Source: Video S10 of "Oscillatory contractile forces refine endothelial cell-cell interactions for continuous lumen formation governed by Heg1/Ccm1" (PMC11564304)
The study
The authors film endothelial cells in living, anaesthetised zebrafish embryos as neighbouring sprouts join to form the dorsal longitudinal anastomotic vessel (DLAV). They ask how actomyosin, blood flow and the genes heg1 and krit1 (ccm1) affect cell-cell junctions and lumen formation.

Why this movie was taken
Contorted junctions, mainly studied in mutants, were also seen in a fraction of wild-type embryos. This movie follows one such wild-type case. Green is Cdh5-Venus (VE-cadherin), marking endothelial cell-cell junctions. Red is Myl9a-GFP, a myosin light chain reporter of the actomyosin cytoskeleton, shown in red although the tag is GFP; it is expressed mosaically, so only some cells carry it. Single merged panel, confocal, imaged from 32 hours post-fertilization. The printed clock runs from 00:00 to 42:02, apparently min:s, over 98 frames (about 26 s apart). No scale is given.

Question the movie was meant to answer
How does the shape of a contorted endothelial junction behave over time in a wild-type embryo, and where is myosin relative to it?

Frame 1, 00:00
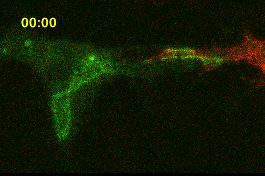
The endothelial cells here are joining neighbouring sprouts into the DLAV, the vessel that runs along the dorsal side of the trunk. In zebrafish anastomosis, it is known that tip cells first touch at a VE-cadherin patch, which opens into a ring around apical membrane; cell rearrangement then lengthens the ring, and its inside becomes a luminal pocket [PMC11550478]. Actin-driven protrusion extends these junctions [PMC6119192] and myosin II tenses them, so a junction's outline reflects the balance of push, pull, adhesion and any luminal pressure.

One sprout already has extended contacts, probably between its stalk and tip cells. VE-cadherin outlines two linked loops: one along the stalk, closed ventrally and pinched at an angular shoulder, and another in the dorsal branch. The thin bridge to the next sprout also holds two linked parts. Toward the left-hand sprout run two parallel sides, the upper ending without a visible connection; the lower steps down into a small ring beside the Myl9a-positive cell body. This pinched, uneven contact is the likely contorted junction. The Myl9a-positive cell reaches along the whole bridge and past its end. Its reporter is strongest in the cell body but overlaps the contact, though GFP and Venus spectra overlap. The other cells' apparent lack of myosin probably reflects mosaic expression. One frame cannot show whether the shape is stable or whether myosin causes it.

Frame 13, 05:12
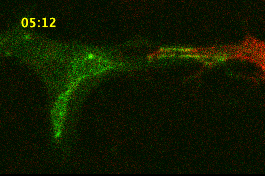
The stalk contact is remodelling within minutes, while the bridge contact barely changes. The two VE-cadherin sides of the stalk loop steadily draw together, and the angular shoulder where the stalk meets the dorsal branch slides ventrally and smooths into a continuous curve. The ventral end stays at the same level, so the stalk loop narrows and also shortens by roughly a quarter, from its dorsal end. Junctional tension, cell rearrangement or falling pressure inside the sprout could each do this, as could the loop turning edge-on. Myl9a cannot decide between them, because this sprout shows no clear reporter and mosaic expression means it may still contain active myosin.

In the bridge, the two sides toward the left-hand sprout stay parallel and the small ring beside the Myl9a-positive cell body persists, so the step between them is not a momentary shape. Myl9a lies between and along the sides without an obvious cable at the step. The cell puts out a thin ventral process below the step and begins a second one under the bridge from its body, both probably filopodia sampling the surroundings.

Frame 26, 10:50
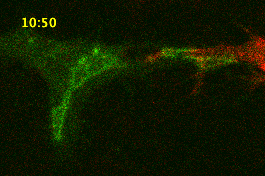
The bridge contact is becoming more uneven, while the stalk contact has largely settled. Toward the left-hand sprout, the lower VE-cadherin side rises, narrowing the gap between the two sides, and it thins to a break in the middle of the bridge. Beside the Myl9a-positive cell body, the small ring lengthens by roughly a third toward that body and its lower edge drops into a blunt ventral point. One part of the contact is thus flattening as the other grows. Ring elongation is the normal course of anastomosis and is known to depend on junction-based lamellipodia at the ring's poles [PMC6119192]; whether these drive it here cannot be seen.

The ventral point lies at the base of the ventral process, which grows longer, swings downward and carries more visible Myl9a. The process may be pulling the junction locally, or the cell may be rearranging its cortex there. Myl9a fills the cell on both sides of the step without a distinct cable, so local contraction is possible but unproven, and rotation of the contact could also alter its outline.

The stalk loop stays narrow with its ventral end in place and its two sides still separable, so its earlier narrowing was not the start of collapse.

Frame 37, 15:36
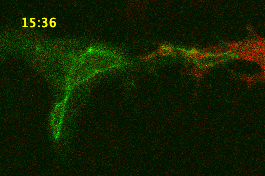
The bridge contact takes on a figure-of-eight outline. In mid-bridge its VE-cadherin sides meet in a single line from about 14:44, leaving a slender pocket toward the left-hand sprout, whose two sides stay apart, and a triangular pocket beside the Myl9a-positive cell body. The triangular pocket continues to lengthen toward the body, and its ventral corner sits at the base of the process. The crossing could be a real twist of the ring, a zippered stretch, or two sides overlapping in projection. Loss of heg1 or krit1 is known to give zigzag or contorted junctions [PMC11550478], so a similar shape here shows that wild-type cells can reach it.

The process first thins and lengthens, then its distal part fades as Myl9a-rich material broadens its base. Traction or cortical contraction there could hold the corner down. Late in the interval, Myl9a also becomes prominent at the slender pocket's end, near the thin extension toward the left-hand sprout. Both places fit local pulling, but the reporter shows myosin's location, not its force, and Venus bleed-through may add to the overlap.

On the stalk, the narrow ventral loop persists below its pinch, while the dorsal loop widens appreciably. A pocket may be expanding dorsally, but the outline does not show whether it holds a lumen.

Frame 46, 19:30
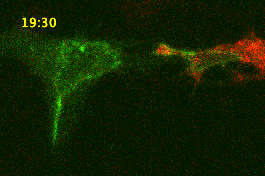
The bridge contact keeps its two-pocket contortion rather than relaxing. VE-cadherin still outlines the slender pocket toward the left-hand sprout and the triangular pocket beside the Myl9a-positive cell body, and by the end the triangle's side facing the left-hand sprout drops more steeply into its ventral corner. Myl9a first splays across the base of the process, then gathers into a compact wedge there, which fits a maintained local pull but does not prove one.

On the stalk, the ventral loop keeps its width until about 18:12, then its sides close into one line over the next minute or so. The dorsal loop widens gradually at the same time, which suggests contact area or fluid shifting dorsally, or a turn of the sprout.

The last 26 seconds bring an abrupt change. The Myl9a-positive extension toward the left-hand sprout is no longer visible, leaving a rounded, Myl9a-rich end, and the left-hand sprout's outline shifts. A tensed link may have detached and recoiled. However, in the same frame the Myl9a-positive cell body, far from that link, brightens by roughly 45%, and the surrounding haze changes. A sudden movement of the embryo through the focal plane is therefore the more likely cause, and part of the greater Myl9a at the blunt end must come from it.

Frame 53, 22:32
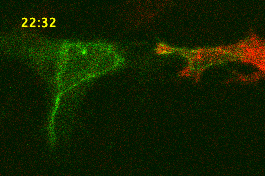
The Myl9a-positive cell remodels its ventral foot, while the bridge junction stays contorted. The thin process at the foot fades within the first minute. A broader, Myl9a-rich protrusion then grows from the same base toward the left-hand sprout, leaving two prongs by the end. VE-cadherin still runs down into this foot, and its side facing the left-hand sprout now curves inward. The corner therefore outlasts the process, so pull from that single filopodium is unlikely to be what holds it; cortical tension or adhesion across the broader base is more plausible. Myl9a also brightens within the triangular pocket while the cell body changes little, but forms no clear cable along the junction.

The blunt end is itself part of the contact: VE-cadherin outlines a small second pocket there, joined to the triangular one by a single-line neck, so the figure-of-eight persists.

The extension toward the left-hand sprout does not reappear, and the cell body keeps its new brightness. This argues against a passing twitch and fits a lasting change in the plane being seen, though retraction remains possible; the blunt end withdraws no further.

The stalk contact stays a single VE-cadherin line but bows and its ventral part dims, suggesting slackening or tilt rather than renewed opening.

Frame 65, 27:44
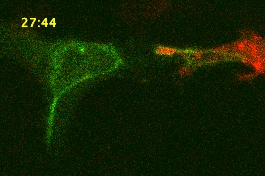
The bridge junction is partly relaxing as the Myl9a-positive cell withdraws its ventral foot. The ventral prong fades within about two minutes, and the one pointing toward the left-hand sprout then shortens and dims. As the foot shrinks by about a third, the ventral VE-cadherin corner rises and the lower side flattens into a shallower arc, though the step in its outline remains. This parallel change supports the broad base, rather than any single filopodium, holding the corner down; falling traction or cortical tension there is plausible, but cell rearrangement or rotation could look similar. The triangular pocket still lengthens toward the cell body, so the contact grows even as its corner relaxes.

Myl9a meanwhile becomes moderately more concentrated at the blunt end facing the left-hand sprout, which changes from a rounded knob to a compact rod. Two VE-cadherin sides can still be separated there, so this Myl9a surrounds or overlies the small second pocket. The cell may be building contractile cortex around it, yet the end neither retracts nor re-extends and the pocket stays open in outline.

The stalk contact straightens and sharpens without reopening, so its earlier dimming was more likely tilt or focus than slackening.

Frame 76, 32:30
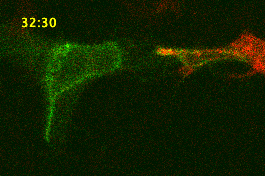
The bridge contact changes at both of its pockets. In the small pocket at the blunt end, the two VE-cadherin sides, still separable at about 29:00, merge into one bright bar by about 30:45, where Myl9a is also concentrated. The pocket may have closed by zippering or cortical squeezing, though tilt could hide a narrow gap. The blunt end neither advances nor withdraws.

The triangular pocket contorts again, so its earlier relaxation was only temporary. Its VE-cadherin side facing the left-hand sprout becomes a steep edge running down to a sharper ventral corner, while the lower side arches between that corner and the cell body. In step with this, the Myl9a-positive foot first thins into a short ventral process, then gathers into a compact wedge from about 30:20. The foot and corner again change together, supporting local traction or cortical contraction at the base, although cell rearrangement could move both. Myl9a forms no clear cable along the lower side.

The longer-standing process beneath the bridge, from the same cell's ventral body, thins and loses Myl9a, so it is probably being withdrawn.

In the left-hand sprout, the dorsal loop widens further and its pointed end becomes squarer, suggesting expansion, altered tension or tilt. Its stalk contact remains a single line.

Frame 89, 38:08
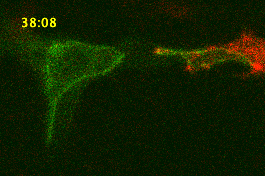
The bridge junction keeps its contortion but changes its form. The VE-cadherin upper side, straight before, now dips near the foot and arches up toward the Myl9a-positive cell body, so both sides bow together. The ventral corner also shifts slightly toward that body, lengthening the narrow neck behind the blunt end. The sides may be zippering together there, or cortical tension may be drawing the foot inward; rotation remains possible.

The foot briefly extends a spike toward the left-hand sprout around 35:30 to 36:30, then gathers into a compact Myl9a-rich knob. From about 36:24, Myl9a also appears in patches along the adjacent lower side, the closest yet to junction-associated myosin, though not a continuous cable. Meanwhile Myl9a at the blunt end shrinks from a rod to a small tip focus without clear retraction, so the earlier enrichment was transient.

The process beneath the bridge withdraws, consistent with exploration. The left-hand sprout's dorsal loop becomes pointed again, so its squaring was reversible; its stalk contact stays closed.

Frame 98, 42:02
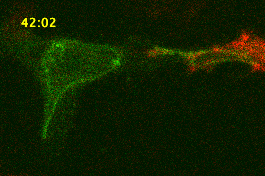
The Myl9a-positive cell reaches out again toward the left-hand sprout. From about 39:00 its blunt end grows into a thin, tapered, Myl9a-bearing extension that by 40:44 reaches about as far as the one lost from view at 19:30. Myl9a at the tip is by now weak, so outgrowth coincides with less myosin there, as expected of a protrusion driven by actin assembly. A return of the earlier focal plane may contribute, but the advance is gradual.

The bridge junction stays contorted. Its VE-cadherin corner still dips into the foot and the lower side still arches, but Myl9a in the foot loosens from a compact knob into a fainter, ragged patch, and its patches along the lower side fade; the cell body dims less. The junction's shape therefore may not need sustained strong Myl9a enrichment, and adhesion or low cortical tension could maintain it. The foot shifts slightly toward the cell body, lengthening the neck, and the last trace of the process beneath the bridge fades.

In the left-hand sprout, the dorsal loop's facing end blunts again and gains a bright VE-cadherin focus, perhaps clustering or a fold. The stalk contact leans, and its sides part slightly at the dorsal end, suggesting limited reopening or tilt.

Across 42 minutes, the pocket beside the Myl9a-positive cell body lengthens roughly 2.5-fold, yet the contortion changes form without resolving, with Myl9a transiently near its corner and tip but never forming a clear continuous cable.

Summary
Endothelial cells of neighbouring sprouts are building the DLAV. VE-cadherin outlines their contact surfaces as loops, whose shape is expected to reflect protrusion, actomyosin tension, adhesion and any lumen pressure. In the bridge, the contact starts as two parallel sides plus a small ring beside the Myl9a-positive cell body (00:00 to 05:12). By 15:36 it is a figure-of-eight: a slender pocket toward the left-hand sprout, a single-line neck, and a triangular pocket with a ventral corner at the base of a process. The triangular pocket lengthens toward the cell body throughout, roughly 2.5-fold by 42:02, while the small pocket closes in outline around 30:00. The ventral corner outlives the process (22:32), rises as the foot shrinks (27:44), sharpens again (32:30) and remains at 42:02. The extension toward the left-hand sprout vanishes at 19:30, together with a sudden, lasting brightening of the whole Myl9a-positive cell body, so a focal or embryo shift is likely; an extension returns from about 39:00. In that sprout, the ventral stalk loop closes into one line by about 19:30, while the dorsal loop widens gradually before and after. Flow and lumens were not visible, so their contribution is unknown.

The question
The movie answers this partly. A wild-type junction can be contorted and dynamic: the bridge contact becomes a figure-of-eight, partly relaxes and contorts again, yet keeps elongating and does not become a smooth oval by 42:02 (15:36, 27:44, 32:30, 42:02). Myl9a lies throughout the cell in the bridge, denser on the dorsal side of the large pocket than inside it, and is repeatedly enriched in the foot at the ventral corner and at the blunt end, with only transient patches along the lower side (about 36:24 to 38:08) and no clear continuous cable. Red signal along the left-hand sprout's junctions is about a quarter of the Venus signal, so bleed-through matters at junctions but cannot explain the strong signal in the foot and at the blunt end. Whether myosin causes the bends, and whether the neck is a true twist, remain unresolved, given a projected view, mosaic labelling and no force measurement or perturbation.

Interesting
1. The ventral corner tracks the broad foot and outlives individual processes. The foot could be an adhesive or contractile anchor that deforms the junction. Confidence is moderate for the association and low for cause. Laser-cutting the foot, or briefly inhibiting myosin, while tracking the corner would test it.

2. One pocket grows as its linked partner closes, in both the bridge and the left-hand sprout. Contact surface or fluid may be moving from the small pocket to the large one. Confidence is moderate for the bridge pocket's growth, lower for closure, which tilt could mimic, and low for transfer. Three-dimensional imaging with an apical marker and a blood tracer would separate these.

3. Myl9a is concentrated at the blunt end from 19:30, forms a rod (27:44 to 32:30), then dwindles before the end extends again toward the left-hand sprout (39:00 to 42:02). High cortical myosin could restrain protrusion and its loss permit it. Confidence is moderate for the late sequence and low for cause and for detachment at 19:30. Fast volumetric imaging with spectrally distinct actin and myosin reporters, plus local activation of RhoA at the tip, would test it.

